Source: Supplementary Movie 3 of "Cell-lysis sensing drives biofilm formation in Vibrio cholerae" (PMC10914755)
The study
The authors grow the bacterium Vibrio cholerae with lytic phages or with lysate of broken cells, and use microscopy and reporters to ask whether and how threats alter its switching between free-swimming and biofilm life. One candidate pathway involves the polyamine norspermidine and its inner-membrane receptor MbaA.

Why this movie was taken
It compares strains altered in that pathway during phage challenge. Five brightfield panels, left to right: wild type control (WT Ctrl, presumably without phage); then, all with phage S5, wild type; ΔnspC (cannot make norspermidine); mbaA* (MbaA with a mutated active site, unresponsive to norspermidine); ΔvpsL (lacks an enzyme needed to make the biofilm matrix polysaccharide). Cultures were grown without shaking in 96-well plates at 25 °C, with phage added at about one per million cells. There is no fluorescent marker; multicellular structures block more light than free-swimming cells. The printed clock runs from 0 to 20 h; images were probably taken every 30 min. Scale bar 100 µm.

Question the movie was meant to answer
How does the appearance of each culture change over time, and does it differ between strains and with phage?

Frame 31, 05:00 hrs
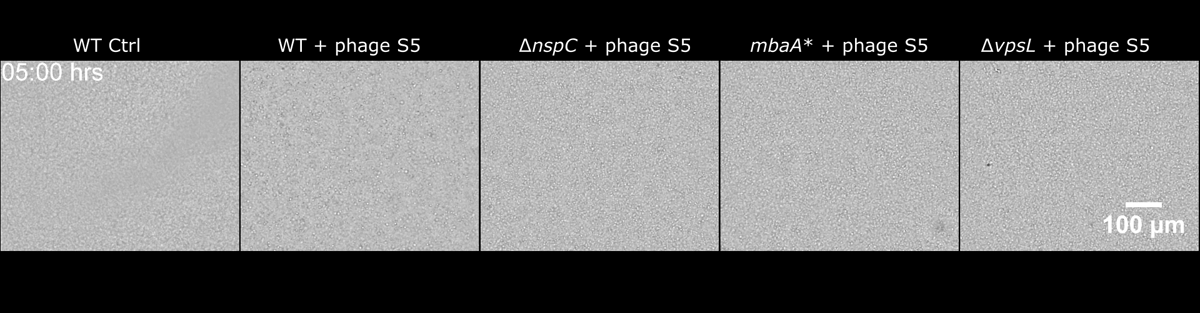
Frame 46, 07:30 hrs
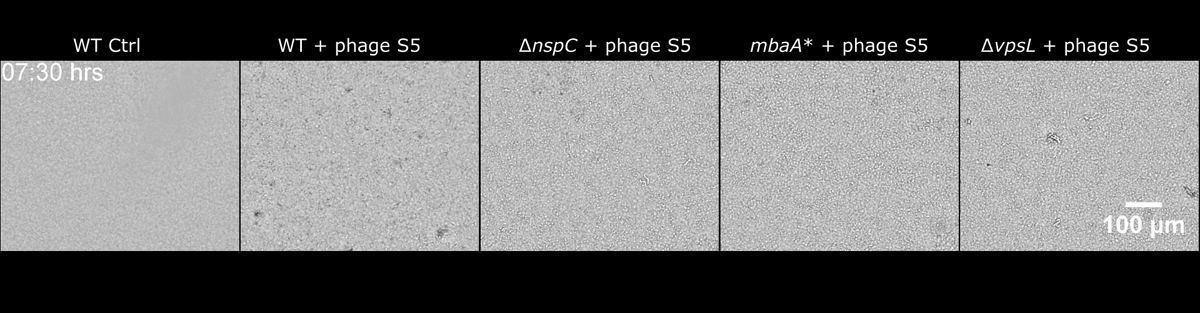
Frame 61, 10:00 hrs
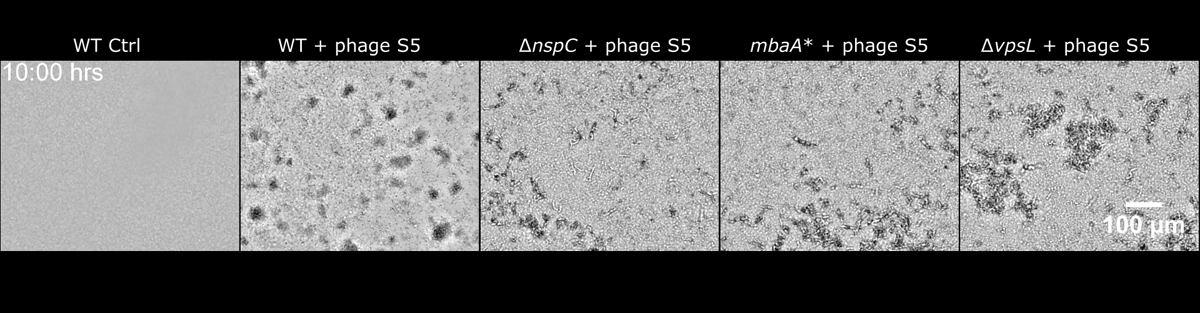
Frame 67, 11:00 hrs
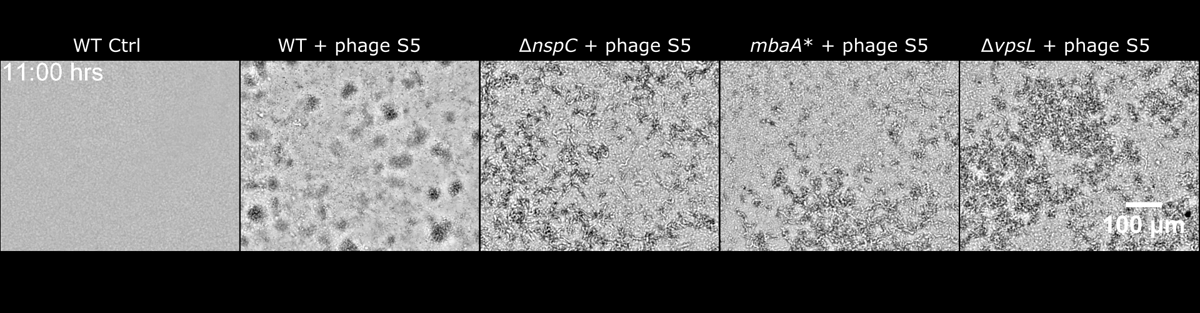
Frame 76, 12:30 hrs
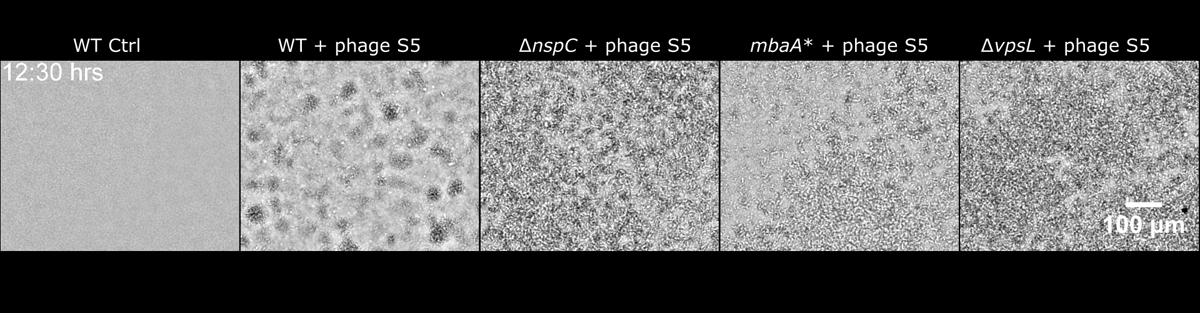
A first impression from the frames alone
Cells that cannot make VPS aggregate hours before the two signalling mutants. Seen: loose pieces are present at 5:30, about 1.5-2 h after the grain collapse. They are dark flocs by 8:00 and a mass hundreds of µm wide by 11:00. ΔnspC and mbaA* show clear clumps only from about 9:00-9:30. Known: V. cholerae has a VpsL-independent aggregation route under quorum-sensing control (PMC6351105). Inference: ΔvpsL still makes and senses norspermidine, so the lysis signal may also drive a matrix-independent adhesion that VPS normally hides or replaces with anchored colonies. Debris or DNA glue and different survivor numbers are alternatives.

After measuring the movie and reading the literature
Matrix-less cholera bacteria clump slightly before signalling mutants
In the single field shown per strain, cholera bacteria that cannot make biofilm sugar start clumping after virus attack roughly half an hour to an hour before two signalling mutants, with a few loose pieces visible two to three hours earlier, but all three strains clump, as the authors already report, and nothing here shows that the timing difference belongs to the strain.

Nothing in this paper's movies can show why the strain without VpsL clumps first: there is one field per strain, no phage-free ΔvpsL, and no double mutant. What can be tested is whether it does so here.

After phage S5 lyses the cultures, all three mutants gather into loose dark flocs that later cover the field, while wild type builds fixed colonies (image-to-image correlation 0.96-0.98 from 9.5 h, never above 0.50 in the mutants). From 5.5 to 7 h the ΔvpsL field holds two to four pieces per image, 14 piece-images in all, against 2 in ΔnspC and 0 in mbaA*. Pasted copies were recovered 280 of 280 times in each mutant panel, so the pieces are not hidden there. ΔnspC matches ΔvpsL briefly at 7.5 h, five pieces each.

Measured as area, the lead is smaller. ΔvpsL passes 5% at 8.5 h, mbaA* at 8.9 h and ΔnspC at 9.1 h. The order holds in 48 of 48 comparisons with absolute thresholds and 36 of 36 with thresholds scaled to each panel's grain, and in 16 of 16 quadrant pairs at the main 5% and 10% settings. The lead is about 0.2 to 1.0 h, with one exception of 2.1 h. So the order is real in this field, but 'hours' describes only a handful of pieces.

The proposed cause is untested. Both signalling mutants clump, so norspermidine signalling is not required; at most it advances clumping. In favour of that idea, wild type with phage, whose signalling is also intact, reaches 5% at 8.6 h, ahead of both signalling mutants, though it makes a different structure. Against it, one ΔvpsL object is present at 3 h, before mass lysis, and ΔvpsL lacks the matrix itself and comes from a different source. More survivors is not supported: grain equals mbaA*, though it is slightly above ΔnspC, and six-replicate fluorescence shows no early ΔvpsL advantage.

The paper already reports the aggregates in these three strains, shows them at 15 h, filters them from its curves and suggests released polymers. It does not give their order. Known quorum-sensing aggregation needs no VpsL but appears at 19-22 h with wild type and ΔvpsL alike; phage-resistant surface mutants can also autoaggregate.

My reading is shared VPS-independent clumping with an early start in this one ΔvpsL field (inference, about 50%). Only the onset order is new, and it is unreplicated.

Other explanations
(a) Depletion or glue by polymers and DNA from lysed cells, the authors' speculation. For: 3 of 3 mutants clump after lysis. Against: does not by itself explain the ΔvpsL lead. Untested. About 40% as the physical cause of clumping; overlaps with the best explanation.
(b) Norspermidine-driven, matrix-independent adhesion (first reader). For: ΔvpsL and WT, both with intact signalling, start before both signalling mutants. Against: both signalling mutants clump anyway; WT forms anchored colonies, a different structure, so its timing is not the same process; ΔvpsL also lacks VPS itself and is listed with a different source from the nspC and mbaA* strains. About 10%.
(c) Quorum-sensing aggregation (PMC6351105). For: VpsL-independent. Against: 19-22 h onset near stationary phase at high density, WT and ΔvpsL alike, versus 5.5-9 h after lysis here. About 8%.
(d) More survivors or faster regrowth in ΔvpsL. For: grain slightly above ΔnspC. Against: grain equals mbaA*; Fig. 3C (n = 6, read by eye) shows ΔvpsL at or below mbaA* through about 5-13 h. About 10%; a few more founder groups in this field remains possible.
(e) Phage-resistant O-antigen mutants that autoaggregate, as for a gmd mutant selected by another phage (PMC8706939). S5 receptor unknown. About 20% as a contributor in all three; untested.
(f) Imaging or display artefact. Against: the order survives grain-normalised thresholds, pieces move and grow. One dust speck is an artefact and was excluded. About 3%.

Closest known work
Nearest: PMC10914755, the source (opened, passages and figures): same aggregates in the same 3 strains. Left as new: only the onset order, 1 field per strain.
PMC6351105 (opened, passages): VpsL-independent, HapR-dependent aggregation in liquid, with eDNA affecting size. Same: no VPS needed. Differs: no phage, 19-22 h onset, WT and ΔvpsL similar in timing.
PMC8609355 (opened, passages): secreted proteases set aggregation onset in ΔvpsL strains. Same: onset time is variable. Differs: no phage or norspermidine in the passages read.
PMC8706939 (opened, passages): phage-resistant gmd mutant autoaggregates. Same: phage plus clumping. Differs: other phage, selected mutant, no VPS comparison in the passages read.
PMC9243289, PMC5646818, PMC8079147 (not opened, search abstracts only): depletion aggregation in Pseudomonas; norspermidine/MbaA control of biofilms.

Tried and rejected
Masking by mutant grain: rejected, 280/280 pasted pieces recovered in each mutant. Threshold choice or panel contrast as the source of the order: rejected, 48/48 and 36/36 comparisons keep it. My earlier argument that within-field variation swamps the lead: withdrawn, since 16/16 quadrant pairs keep the order at the main 5% and 10% settings. Earlier lysis in ΔvpsL: not seen. More survivors: not supported by grain against mbaA* or by Fig. 3C. The MAD-based piece counter loses clumps once they cover much of the field (ΔvpsL falls to 0 at 10.5 h), so it was used only to 9 h. Replication in other movies: impossible. Eight literature searches found no report of this order in open titles and abstracts.

